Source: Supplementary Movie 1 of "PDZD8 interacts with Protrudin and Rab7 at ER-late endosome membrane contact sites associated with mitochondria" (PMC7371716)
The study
The authors study PDZD8, a protein of the endoplasmic reticulum (ER) membrane, in cultured mammalian cells, and ask which partners and organelles it associates with and whether it affects endosome behaviour.

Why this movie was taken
It is the comparison cell with a general ER marker and no tagged PDZD8; companion movies use PDZD8-GFP or a version lacking its coiled-coil domain. Live grazing incidence structured illumination microscopy (GI-SIM, super-resolution) of part of one cell, COS-7 according to the methods. Green: mEmerald-Sec61β, ER. Magenta: Rab7, late endosomes (its fluorescent tag is not certain for this movie). White/grey: OMM, mitochondrial outer membrane, probably Snap-OMM with a far-red SiR dye. Single panel; the first frame is labelled Sec61b only, a later one shows all three channels, so channels appear to be added during playback and some frames may repeat. About 1 frame per second, printed clock 0 to 74 s. Scale bar 2 µm.

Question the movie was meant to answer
How do Rab7-labelled endosomes move, and how are they positioned relative to the ER and mitochondria, in a cell with only the general ER marker?

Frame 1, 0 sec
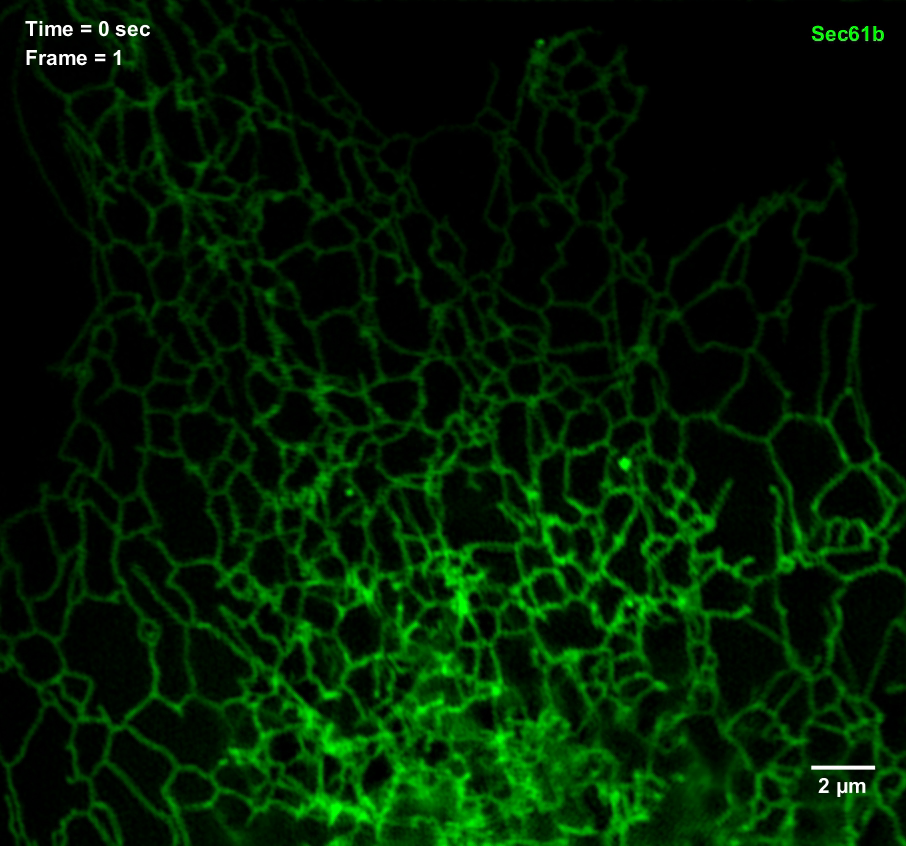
The cell spreads its endoplasmic reticulum (ER) as one continuous membrane system, a net of tubules through which late endosomes and mitochondria must move and which they touch. Sec61β, a tail-anchored subunit of the protein-import channel, marks ER membrane generally, so it reports the network's shape and not contact sites. From other work, reticulons and REEPs curve the tubules, atlastins fuse them at three-way junctions, and microtubule motors or growing microtubule tips pull new ones out. Rab7 late endosomes travel on the same microtubules using dynein and kinesin, and ER contacts can tether them, pass lipid and mark fission sites. PDZD8 is a candidate for such contacts; this cell, without tagged PDZD8, gives the baseline.

At the start the peripheral ER looks intact and well spread: tubules meet mostly at three-way junctions, enclosing polygons from under one to a few micrometres wide, and reach into the thin protrusions at the cell edge. Toward the probable cell centre the network tightens into a dense mesh with hazier patches, perhaps small sheets or overlapping tubules in thicker cytoplasm. Some tubules end freely, possibly growing or retracting; one frame cannot say which. Rab7 and mitochondria are not yet displayed, so the open meshes may well hold organelles.

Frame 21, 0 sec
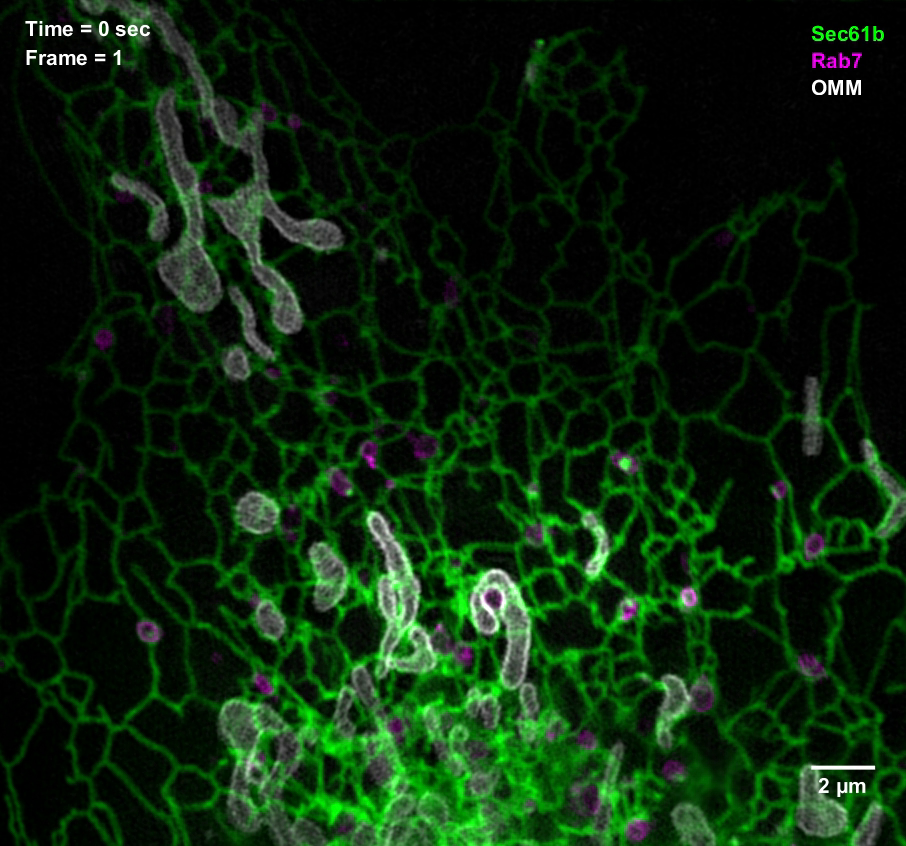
No time has passed, so nothing has moved; the same instant now shows late endosomes and mitochondria within the ER net. Most Rab7 endosomes, seen as spots or rings roughly half to one micrometre wide, lie on or beside ER tubules, from the dense centre out to the sparser periphery. One peripheral endosome coincides with a small Sec61β ring at a tubule's end, so the ER probably curls around it. Another is cupped by a hooked mitochondrion, suggesting a possible three-organelle neighbourhood. In a net this dense, chance overlap is common; only shared movement would argue for tethering.

A bright Sec61β dot sits within one Rab7 compartment, perhaps ER protein delivered for degradation, or a closely apposed fragment.

Mitochondria are mixed: branched tubules, hooks and rounded or swollen bodies, which may be normal or stress-related. They often overlie tubules, while several of the largest meshes hold neither labelled organelle, so the earlier suggestion about occupied meshes is only partly supported.

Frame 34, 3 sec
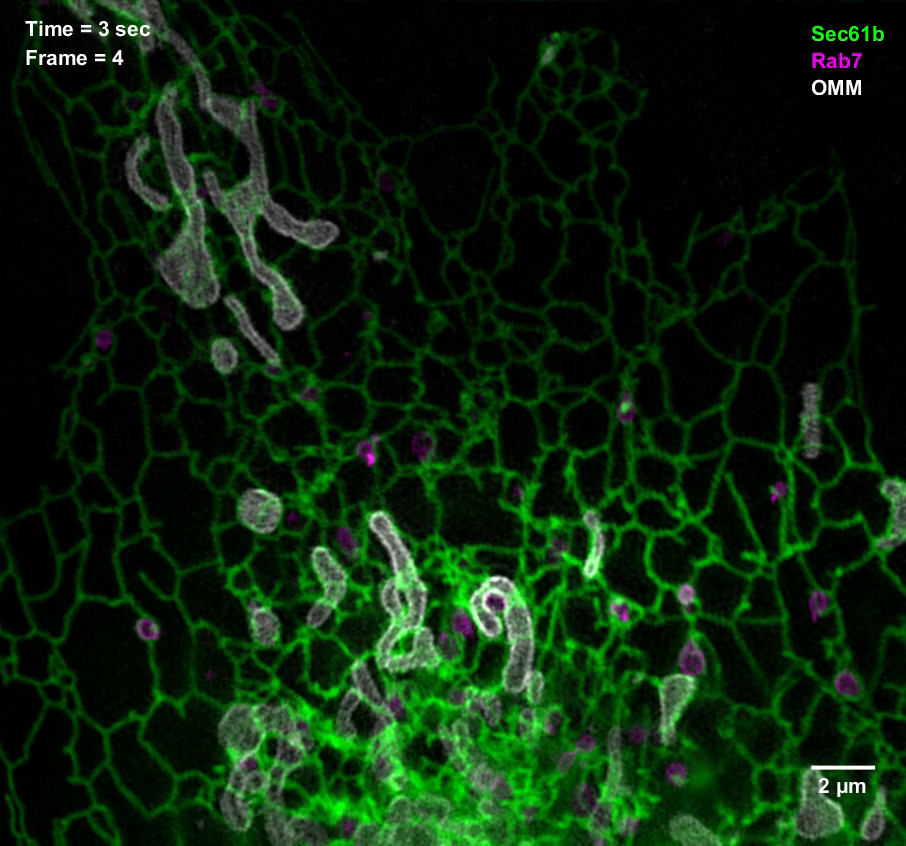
The late endosomes are behaving as two populations, some being hauled and others held or idle. The Rab7 compartment carrying the Sec61β dot travels about 1.5 µm outward, roughly 1 µm in the first second and then more slowly. That is motor-like speed with probable pauses, most likely kinesin on a microtubule. Its dot travels with it, which argues against chance overlap but not between ER protein inside and an attached ER piece. Another endosome shifts outward beside a mitochondrion and becomes teardrop-shaped, as if pulled from its leading end, while a peripheral one runs about 1.8 µm the opposite way.

The endosome cupped by the hooked mitochondrion barely moves, but neither does its host, so tethering and simple confinement both fit.

The ER keeps its overall net while many polygons change shape. Mitochondria flex too: one broad oval body becomes a bent rod, so not all the rounded forms noted earlier need be stably swollen.

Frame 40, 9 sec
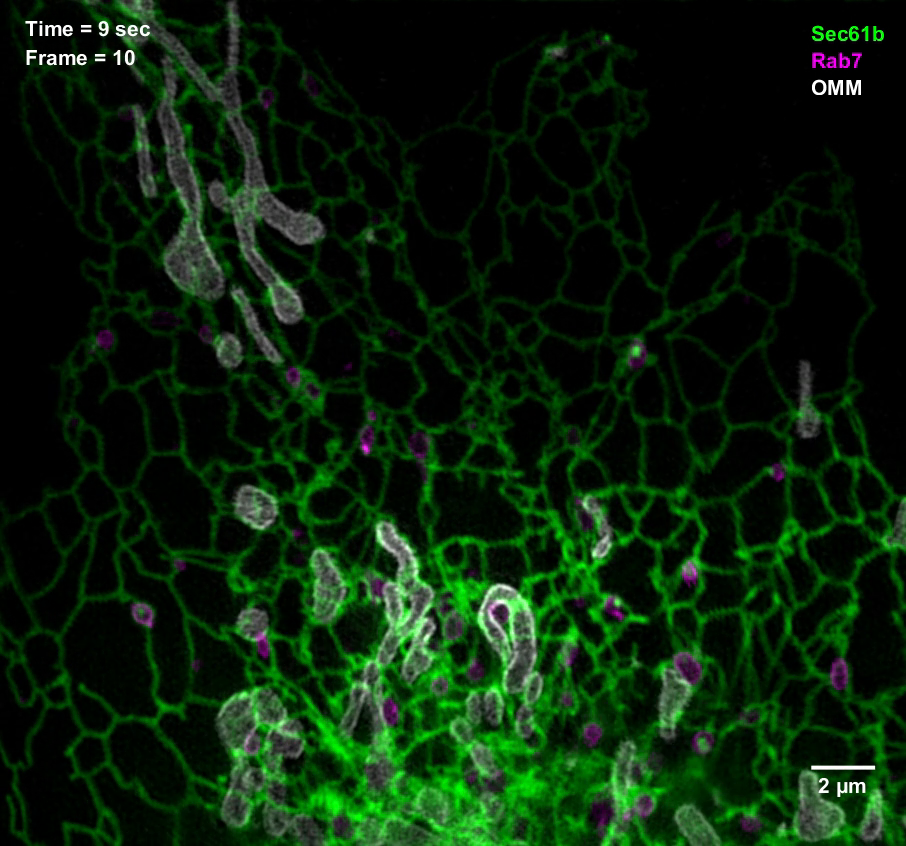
Late endosomes keep their neighbours for seconds even as those neighbours remodel, which fits holding at contacts better than chance overlap but does not prove it. The clearest case is the endosome in the hooked mitochondrion: for most of the interval the hook stays coiled, then within about the last second it opens into a hairpin, and the endosome stays in the bend. A mechanical cage would give the same result. The formerly teardrop-shaped endosome rounds up while staying against its mitochondrion's tip, as though the pull on it had eased.

The endosome carrying the Sec61β dot moves outward another 1.8 µm or so, averaging about 0.3 µm/s, slower than its first run. The dot is still with it, suggesting stable association while a motor works against drag or pauses.

The looped mitochondrion near the centre opens into separate-looking arms; unfolding is as likely as fission. ER polygons keep rearranging without breaking up the network.

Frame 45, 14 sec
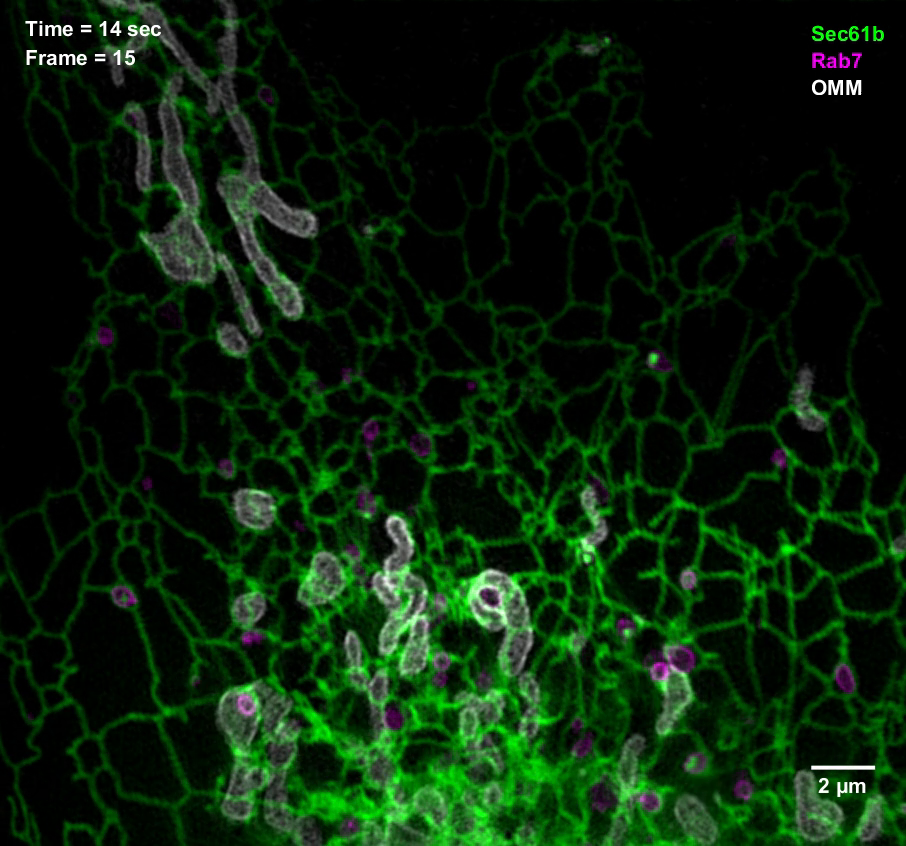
The cell keeps holding some late endosomes at mitochondria while motors deliver others, so it brings endosomes together without visibly merging them. One Rab7 endosome travels about 3 µm over 3 s and reaches the endosome parked at a mitochondrion's tip. The two remain separate for the last second, so this could be docking, a brief "kiss", or just a crowded track.

The hooked mitochondrion recoils within a second of opening and stays coiled around its endosome. Its opening was therefore a transient flex, and caging remains as plausible as tethering. Beside a slender mitochondrion, another endosome shifts past the tip as the mitochondrion straightens, then returns alongside as it bends again. This partly shared movement favours a physical link or a common track over chance overlap.

The Sec61β-dot endosome slows to roughly 0.1 µm/s, probably stalled, and its dot now lies at the Rab7 edge, making an attached ER piece somewhat more likely than internal cargo. The ER net remains continuous as its polygons reshape.

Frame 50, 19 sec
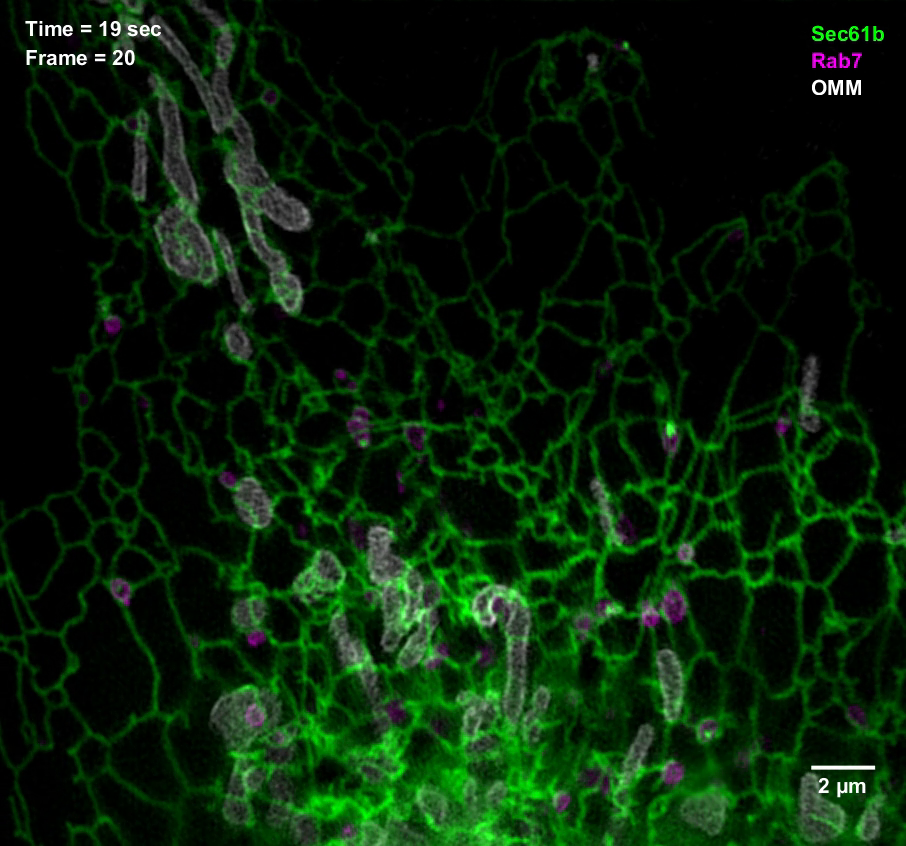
The motors reverse direction on some late endosomes, and endosome–mitochondrion associations now prove separable. The Sec61β-dot endosome drifts back and stalls, then runs about 1.6 µm toward the cell centre in the last second, consistent with dynein overtaking kinesin. The dot trails at its rear, which further favours an attached ER piece being dragged over internal cargo.

The endosome parked at a mitochondrion's tip creeps about 1.6 µm outward. The mitochondrion straightens and follows only partway, leaving a clear gap, so any tether there was temporary. The endosome that had just reached it pulls about 1 µm away within a second, then probably rejoins it by 18 s: repeated contact without visible fusion.

Beside the slender mitochondrion, an endosome slides from the outer toward the inner end while staying alongside, suggesting a sliding contact or shared track rather than a fixed anchor. The hooked mitochondrion loosens from 17 s and is partly uncoiled by 19 s, with its endosome still in the bend. ER tubules keep rearranging around all of them.

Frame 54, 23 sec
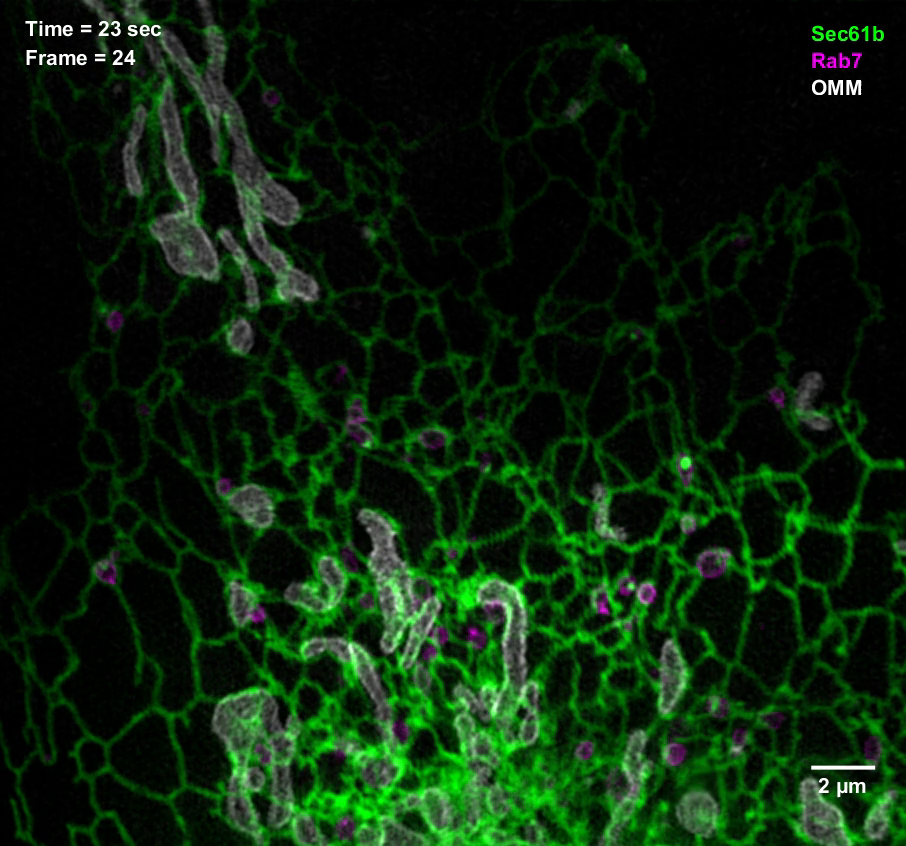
Motors pull a pair of late endosomes apart, so their contact was reversible and did not end in fusion. The larger one, which had already left its mitochondrion's tip, runs about 1.8 µm away, fastest between 20 and 21 s. Its smaller partner stays behind, and two other Rab7 endosomes draw closer to it as separate bodies, perhaps gathering at a microtubule crossing or ER junction.

The slender mitochondrion loses its endosome within a second, probably to a fast inward run, and then bends into an L. It therefore flexes without that cargo, which weakens a stable anchor. The hooked mitochondrion, already partly uncoiled, opens by 21 s. Rab7 signal lingers in the open bend to 23 s, so a closed coil is not needed to retain it.

The Sec61β-dot endosome travels about 1 µm farther inward, then stalls. Its dot still trails behind a tapered body, consistent with drag from attached ER.

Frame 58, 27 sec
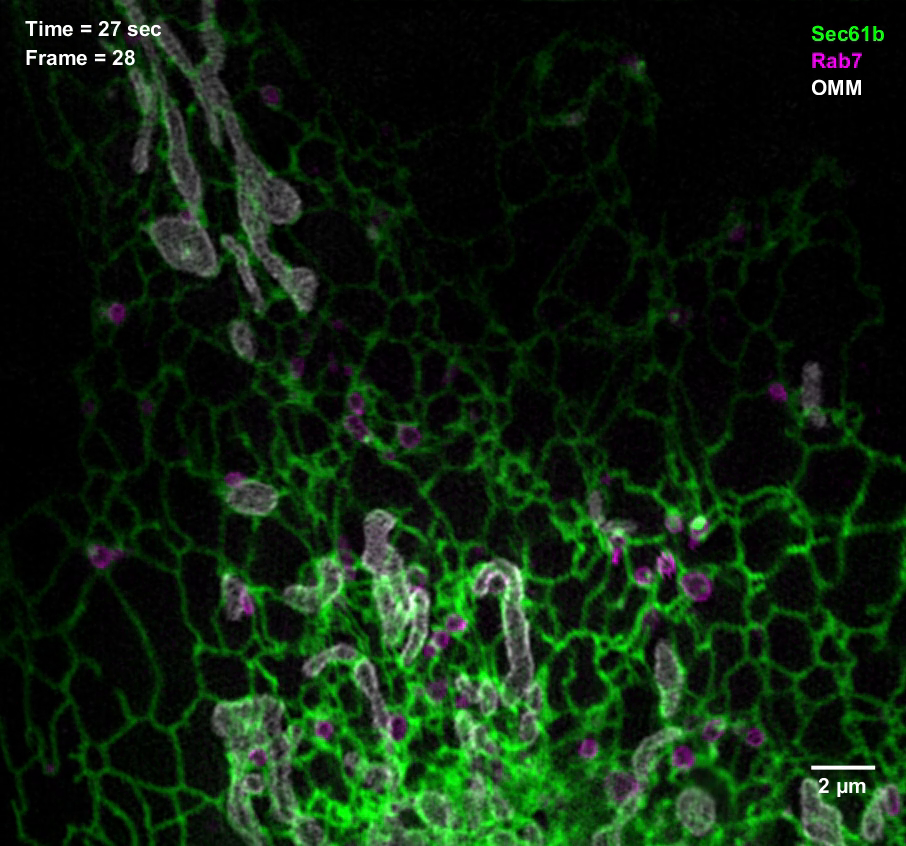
Late endosomes keep exchanging partners, so their contacts look reversible and repeatable. The large endosome pulled away from its smaller partner by 23 s comes back: their centres close from about 2.4 to 1.4 µm between 25 and 26 s as each moves toward the other. They remain separate bodies, suggesting reuse of a track or junction, although a persistent thin link is possible.

The small gathering does not hold. One elongated member shifts about 1.7 µm after 25 s, its brightest Rab7 end trailing, and reaches the foot of the L-shaped mitochondrion by 27 s. That mitochondrion therefore gains a new neighbour shortly after losing its old one; one second of proximity cannot establish a tether.

The Sec61β-dot endosome stays stalled until 24 s, then accelerates inward to nearly 1 µm/s, covering about 1.9 µm and drawing beside another endosome. Its dot still trails, consistent with continued dynein pull against attached ER. The hooked mitochondrion curls again around faint Rab7 signal, while the ER network remains continuous as its polygons reshape.

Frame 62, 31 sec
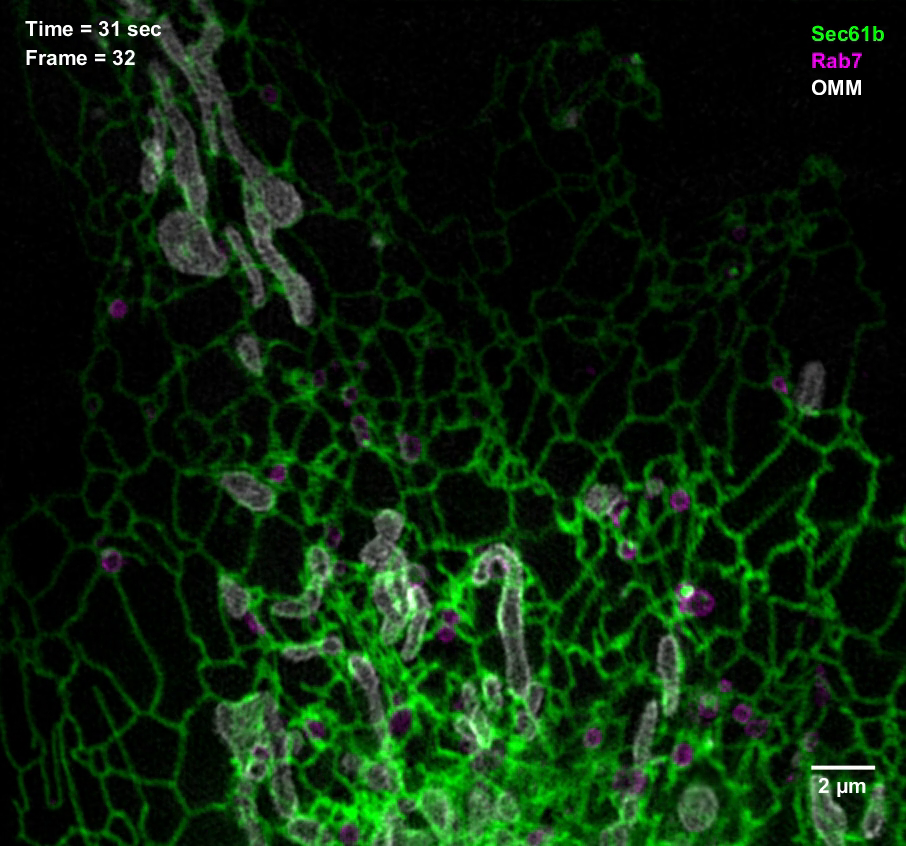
The motors bring the Sec61β-dot endosome up against the large late endosome, while the gathering there disperses. It creeps about 0.6 µm over the first 2 s, then covers roughly 1.3 µm in the next second and stops against the large one, which hardly moves. The dot stays on its outer, rear side, still consistent with dragged ER. The two Rab7 outlines remain distinguishable, so this is apposition, not evident fusion. Meanwhile one neighbour runs about 2 µm outward and another shifts about 1 µm, so opposite motor directions operate within a few micrometres.

The L-shaped mitochondrion folds into a compact body, and the endosome at its foot moves about 1 µm with it. This makes a link more likely than at 27 s, although a shared pull remains possible. By contrast, an endosome on an oval mitochondrion nearer the cell edge slides to its opposite end within a second, then parts slightly as the mitochondrion tilts. The hooked mitochondrion stays coiled around its faint Rab7 body, and the ER remains continuous while its polygons reshape.

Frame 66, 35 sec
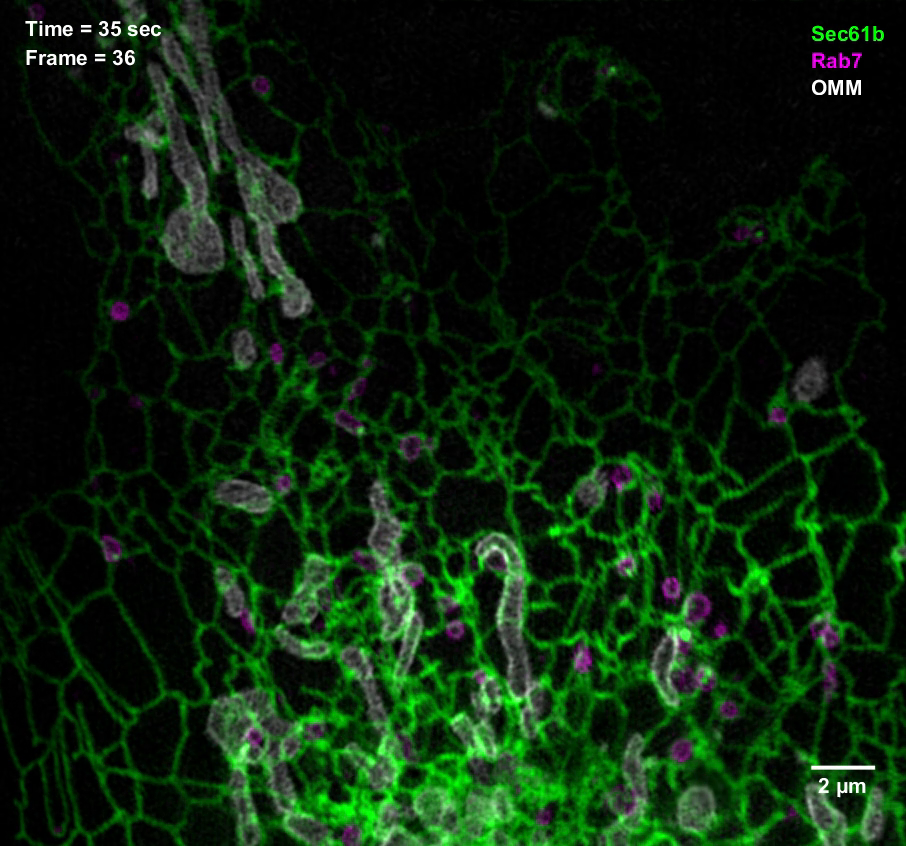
Motors separate the Sec61β-dot endosome from its large partner, so their contact was another pause and not a fusion. The two stay pressed together until 33 s. The dotted one then pulls inward about 1.4 µm over 2 s, reaching a slender mitochondrion's tip, while the large one hardly moves. Its dot smears out at 34 s, then is compact and trailing again. That fits a deformable piece of attached ER under tension, though overlap with a local ER tubule could add to the smear.

As it leaves, a nearby endosome that had been still runs inward about 2.7 µm in 2 s, stopping near the large one, probably on a shared track. Another climbs steadily outward from the dense centre at about 0.6 µm/s. The slender mitochondrion bows around a Rab7 body beside it, so proximity alone may reflect crowding. The compact former L-shape and its endosome part slightly but stay close, consistent with a loose link at most.

